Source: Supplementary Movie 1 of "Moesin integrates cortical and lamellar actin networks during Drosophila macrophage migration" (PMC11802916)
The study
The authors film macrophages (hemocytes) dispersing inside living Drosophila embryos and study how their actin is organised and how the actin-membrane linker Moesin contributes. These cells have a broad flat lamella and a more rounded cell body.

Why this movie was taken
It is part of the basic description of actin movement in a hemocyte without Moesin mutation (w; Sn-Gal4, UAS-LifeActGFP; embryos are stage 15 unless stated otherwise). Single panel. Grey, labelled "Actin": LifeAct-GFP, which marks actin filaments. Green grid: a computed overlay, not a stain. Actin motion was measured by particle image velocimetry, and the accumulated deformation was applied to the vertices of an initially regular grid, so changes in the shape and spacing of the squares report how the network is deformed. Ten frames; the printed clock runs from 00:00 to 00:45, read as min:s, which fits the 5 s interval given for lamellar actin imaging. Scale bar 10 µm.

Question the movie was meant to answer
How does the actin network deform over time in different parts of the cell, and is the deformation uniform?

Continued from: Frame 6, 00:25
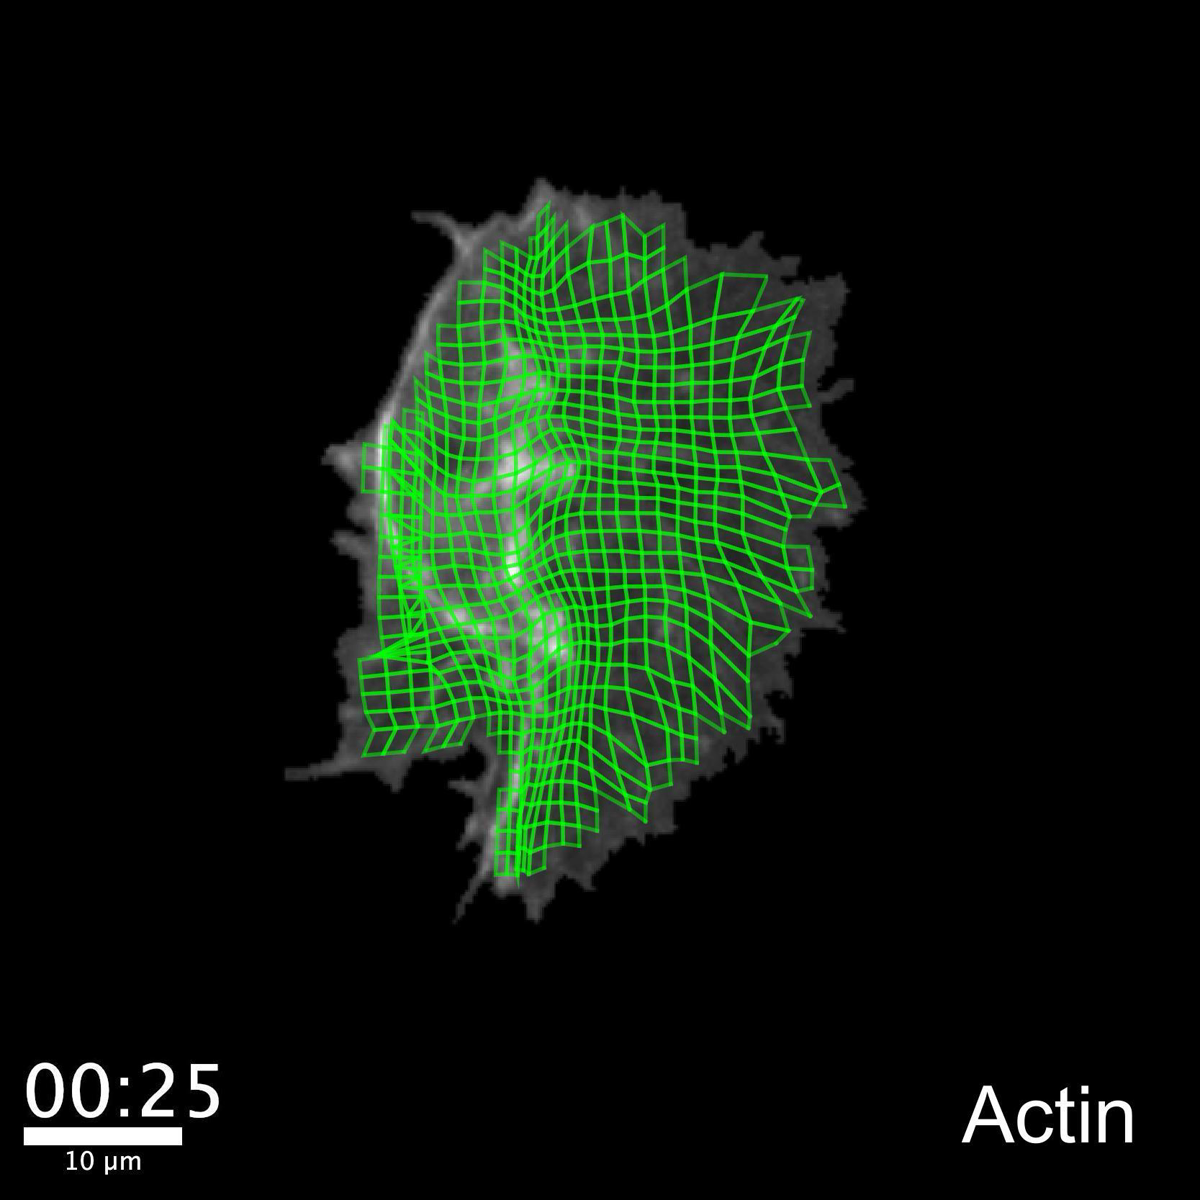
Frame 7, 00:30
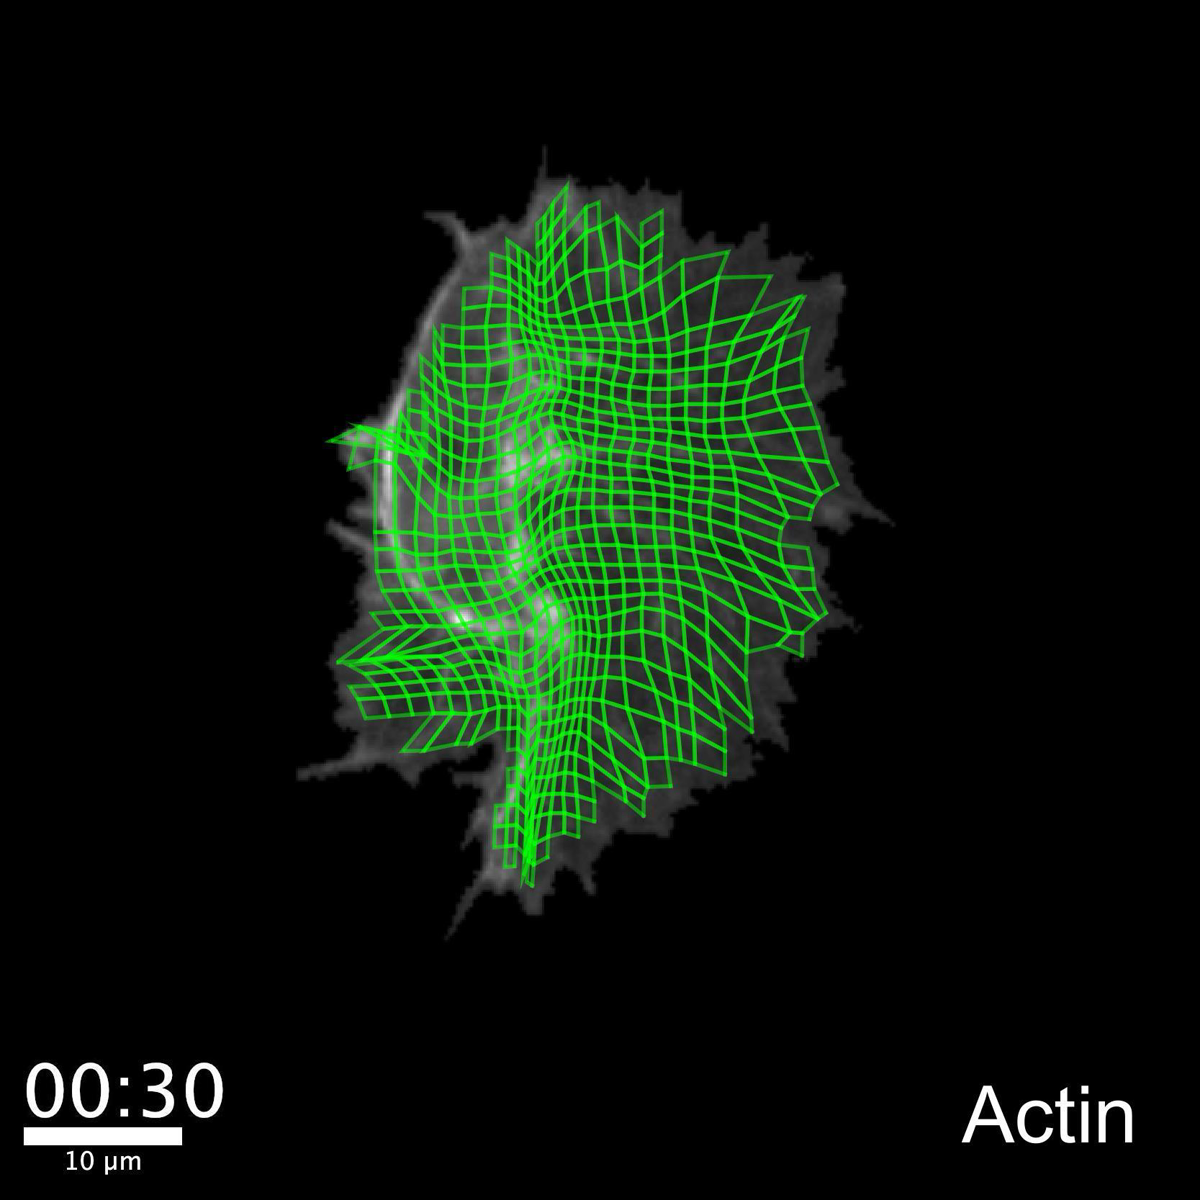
The lamellar network keeps packing against the cell body, and the convergence still comes from both sides. The dense actin band moves forward by only about 0.2 µm, slightly less than before, while lamellar actin moves rearward by about 0.3 µm. Columns at the junction remain crowded and squeeze almost into one line at the cell's lower end. The band's bright lower patch shifts by a few tenths of a micrometre along the junction and slightly back along the cell body's lower border, by actin movement or turnover.

Ahead of it, the lower lamella shears further into large slanted squares as its actin flows obliquely, at about 6 µm/min, toward the middle of the junction. Mid-lamellar squares keep a regular shape but go on shrinking, so strain differs within the lamella too.

The cell resumes probing: the foremost spike and one spike on its upper side each lengthen by roughly 2 µm. The lower flank of the lamella also advances, by about half a micrometre and in places more than 1 µm, while the front between spikes hardly moves.

Much of the overlapping rear grid becomes near-regular within 5 s, which an intact network could not do, so the earlier collapse there was mostly tracking error.

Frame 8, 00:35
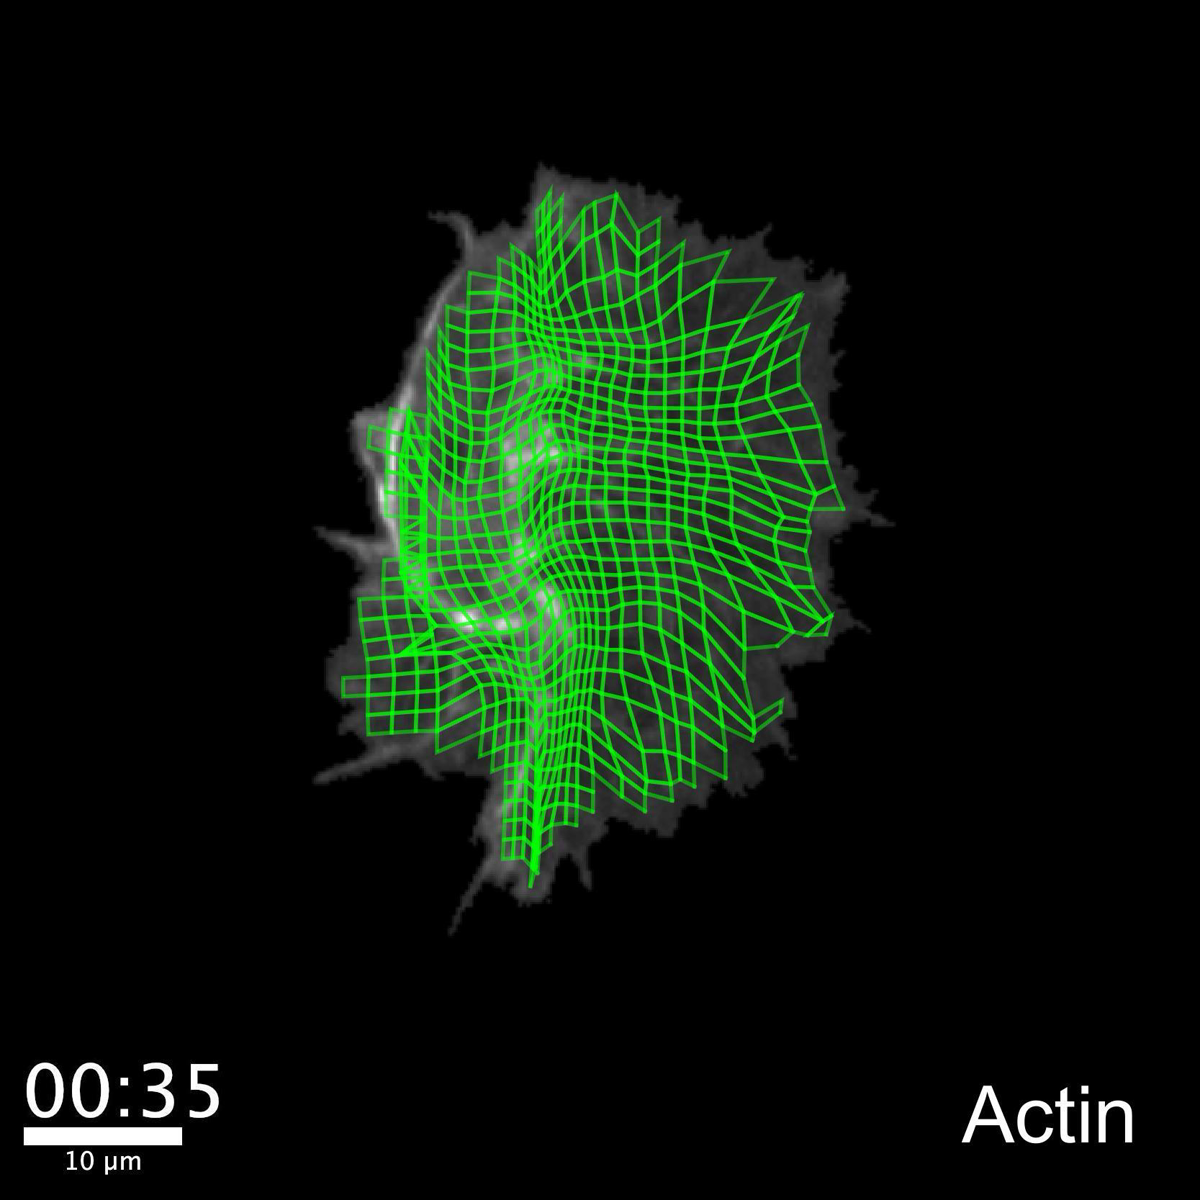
The hemocyte keeps packing actin at the lamella–cell body junction, with the cell body still advancing into the inward-flowing lamella. The band and cell body move forward by about 0.3 µm, and lamellar actin rearward by a similar distance, so neither side alone explains the narrowing columns ahead of the band's lower patch. Mid-lamellar squares keep their shape while shrinking; the lower lamella keeps its large slanted squares, and its flank advances by about another 0.3 µm.

Bright actin now runs more continuously along the cell body's lower border, perhaps as filaments bundle there under contraction, although a small focus change could also contribute.

The small rear projection on the actin-rich edge, separate from the lower rear lobe, loses its tip, withdrawing by about 1.5 µm into a blunt bulge. A neighbouring rear spike lengthens by about 1 µm, so the rear is still not retracting uniformly. The uppermost spike shortens by about 1 µm as the lamella broadens around its base, consistent with local infilling.

The rear grid collapses again, while regular squares replace skewed ones in the lower rear lobe. Neither change follows the cell's modest movement, so I would not read strain from them.

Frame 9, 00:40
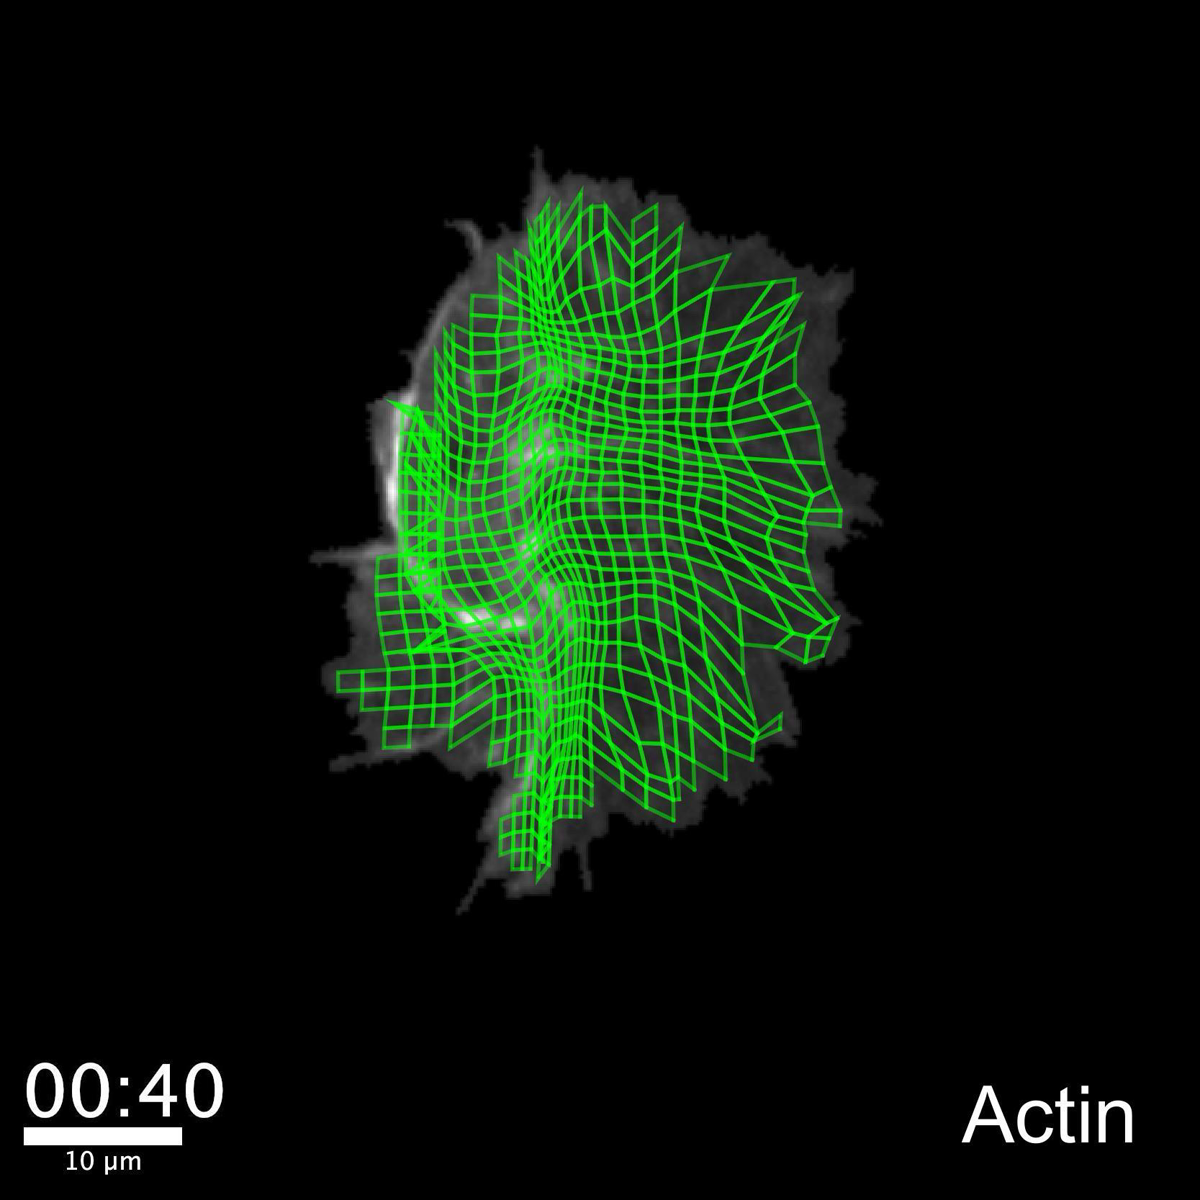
The hemocyte is drawing its rear forward again while the junction stays compressed, and its cell body moves forward largely as a whole. The blunt rear bulge flattens by roughly 1 µm, and the actin-rich edge above it moves inward by a little less. The dense band ahead also advances, by about 0.2–0.4 µm, so the cell body shortens only slightly at most. Bright LifeAct now concentrates in a short stretch of the rear edge, as local cortical contraction could produce.

Columns crowd into thinner strips at the junction's upper end and remain packed below it. Lamellar actin still flows rearward by about 0.3 µm, so the advancing cell body and the returning network continue to close on each other. Mid-lamellar squares keep their proportions better than those near the junction or in the lower lamella, though they too are now clearly smaller.

The lamella fills in by about 1 µm beside its foremost spike, which shortens slightly, and a thin spike emerges at the upper end. Both processes at the lower rear shorten by about 1 µm. The rear grid still overlaps, so its strain remains unreliable.

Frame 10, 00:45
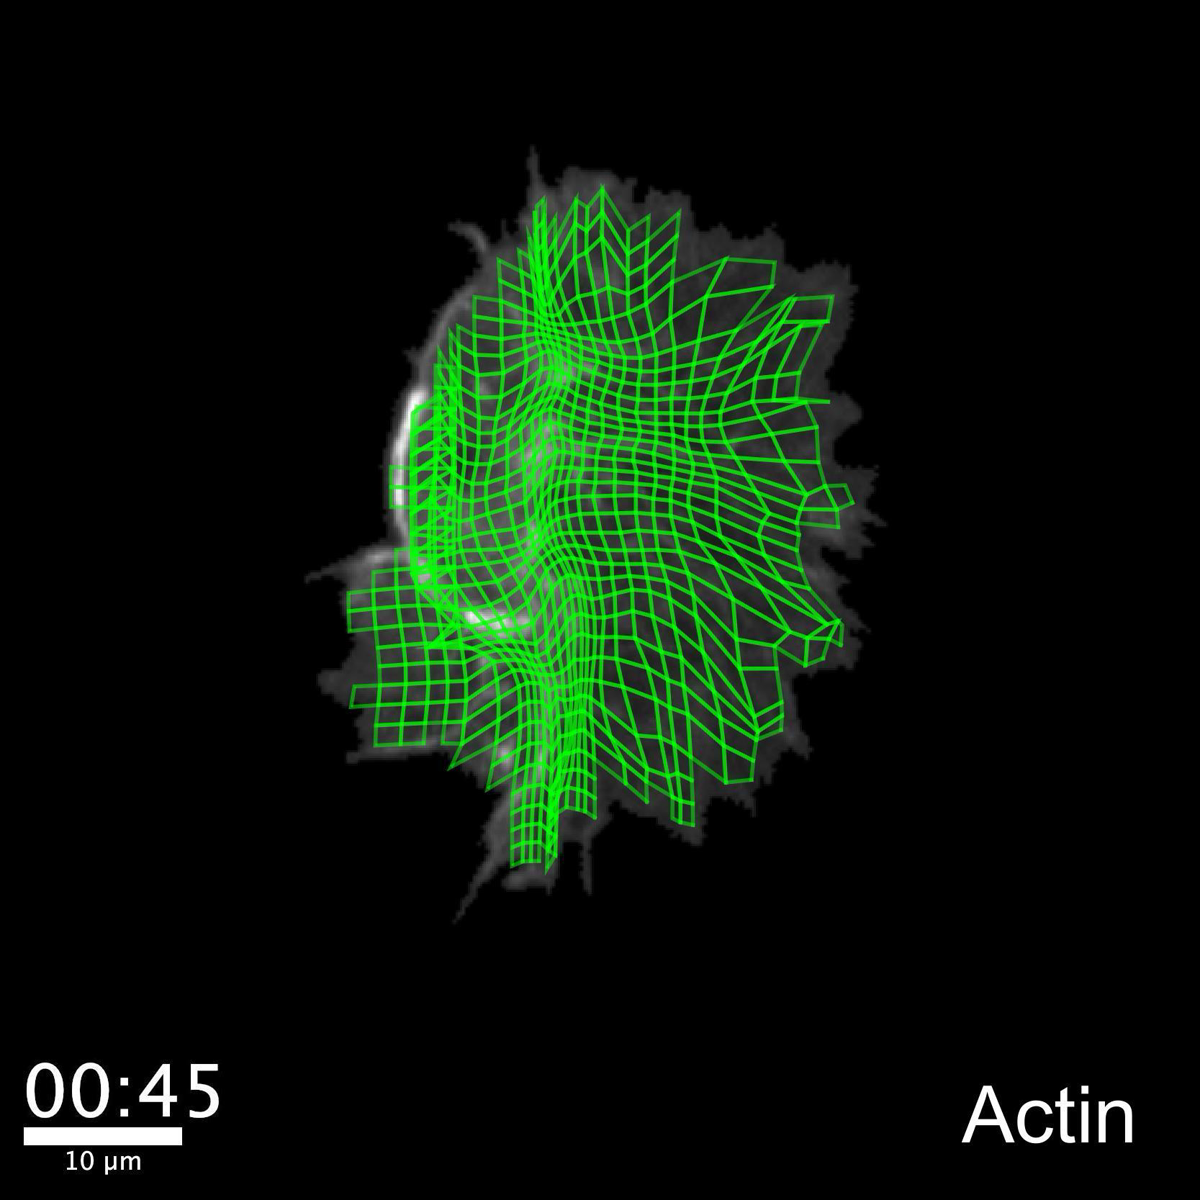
The hemocyte has now absorbed its blunt rear bulge, leaving a smooth, convex edge, probably because the cortex there is contracting. The thin membrane outside that edge withdraws by about 1 µm, and intense LifeAct follows a longer stretch of it, although a line this bright could also include the retracted projection's own filaments. Below it, however, the lower rear lobe widens by about 1 µm, so retraction is still local.

The dense actin band advances by about 0.1–0.2 µm, among its smaller steps, while lamellar actin flows rearward by 0.3–0.4 µm, so flow supplies most of the compression in this interval. Just below the foremost spike the margin pulls back by up to about 1 µm, while the lower lamella advances by a similar amount.

Over 45 s, deformation is clearly non-uniform. Tracked squares that began just ahead of the band shrink to about 40% of their area and mid-lamellar ones to about half, whereas cell-body squares away from the rear edge keep nearly 80%. Mid-lamella keeps the most regular shape within the lamella, but is strongly compressed. The lower lamella shears, and only the outermost strip stretches. Marginal stretch is less certain, and rear-grid strain remains unreliable.

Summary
This hemocyte spreads a thin lamella in front while carrying an actin-rich cell body behind it. Over 45 s its network deforms progressively as two opposing movements meet at the junction. Lamellar actin flows rearward by about 2.5–3 µm, roughly 4 µm/min, within the range reported for freely moving hemocytes (3.2 ± 1.8 µm/min, PMC4398973). The cell body, its dense band and its rear edge move forward by about 2–2.5 µm, without a clear pause, so the cell body translocates. The front gains about 2 µm and the lower flank of the lamella about 4 µm, while spikes extend and retract. At the rear, a small projection is absorbed by 00:45 and LifeAct brightens along the edge, probably through cortical contraction. Polymerisation probably pushes the front and myosin II helps pull, but neither was measured. Moesin's contribution cannot be judged from this one reference cell.

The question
The movie clearly shows non-uniform deformation in this cell. The grid is nearly regular at 00:00 and narrowed ahead of the dense band by 00:10. By 00:25 columns are packed along much of the junction, and by 00:35–00:45 they form thin strips at its ends. Compression is fastest within about 4 µm ahead of the band, at roughly 10% of area per 5 s; mid-lamella loses about half that, and the cell body generally less. By 00:45 squares that began just ahead of the band keep about 40% of their area, mid-lamellar ones about half, and cell-body ones nearly 80%. Mid-lamella therefore keeps its shape better than its neighbours but is not undeformed. The lower lamella shears, and only the outermost strip stretches. The movement of the vertices shows both rearward flow and cell-body advance. The answer is partial for the rear edge, where collapsed and overlapping squares from 00:15–00:20 indicate tracking failure, and for the extreme margin.

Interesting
First, the dense band dims by about 30% although its surroundings converge, mostly after 00:25; the outer lamella dims by only about 12%. Filaments may be disassembling there faster than they arrive, perhaps through cofilin. Low confidence: the cell body dims too, and the whole cell brightens briefly at 00:20, so focus or display could contribute. Fixed-scale z-stacks, speckle imaging of actin turnover and cofilin knockdown would test this.

Second, the rear edge brightens while the rest of the cell dims, so display scaling does not explain it. A local contractile cortex could absorb the projection, or the projection's filaments could simply collapse into the edge. High confidence in the brightening, low in the cause. Myosin II imaging with laser cuts of the edge would separate these.

Third, flow is radial: actin in the lower lamella moves more along the junction than rearward, toward its middle. The same region flows fastest and its margin advances furthest, so assembly is probably strongest there. Uneven Arp2/3 activity, adhesion or contraction could direct it. Moderate confidence in the pattern, low in the cause. Flow maps from several cells, with adhesion, Arp2/3 and myosin markers, would test this.

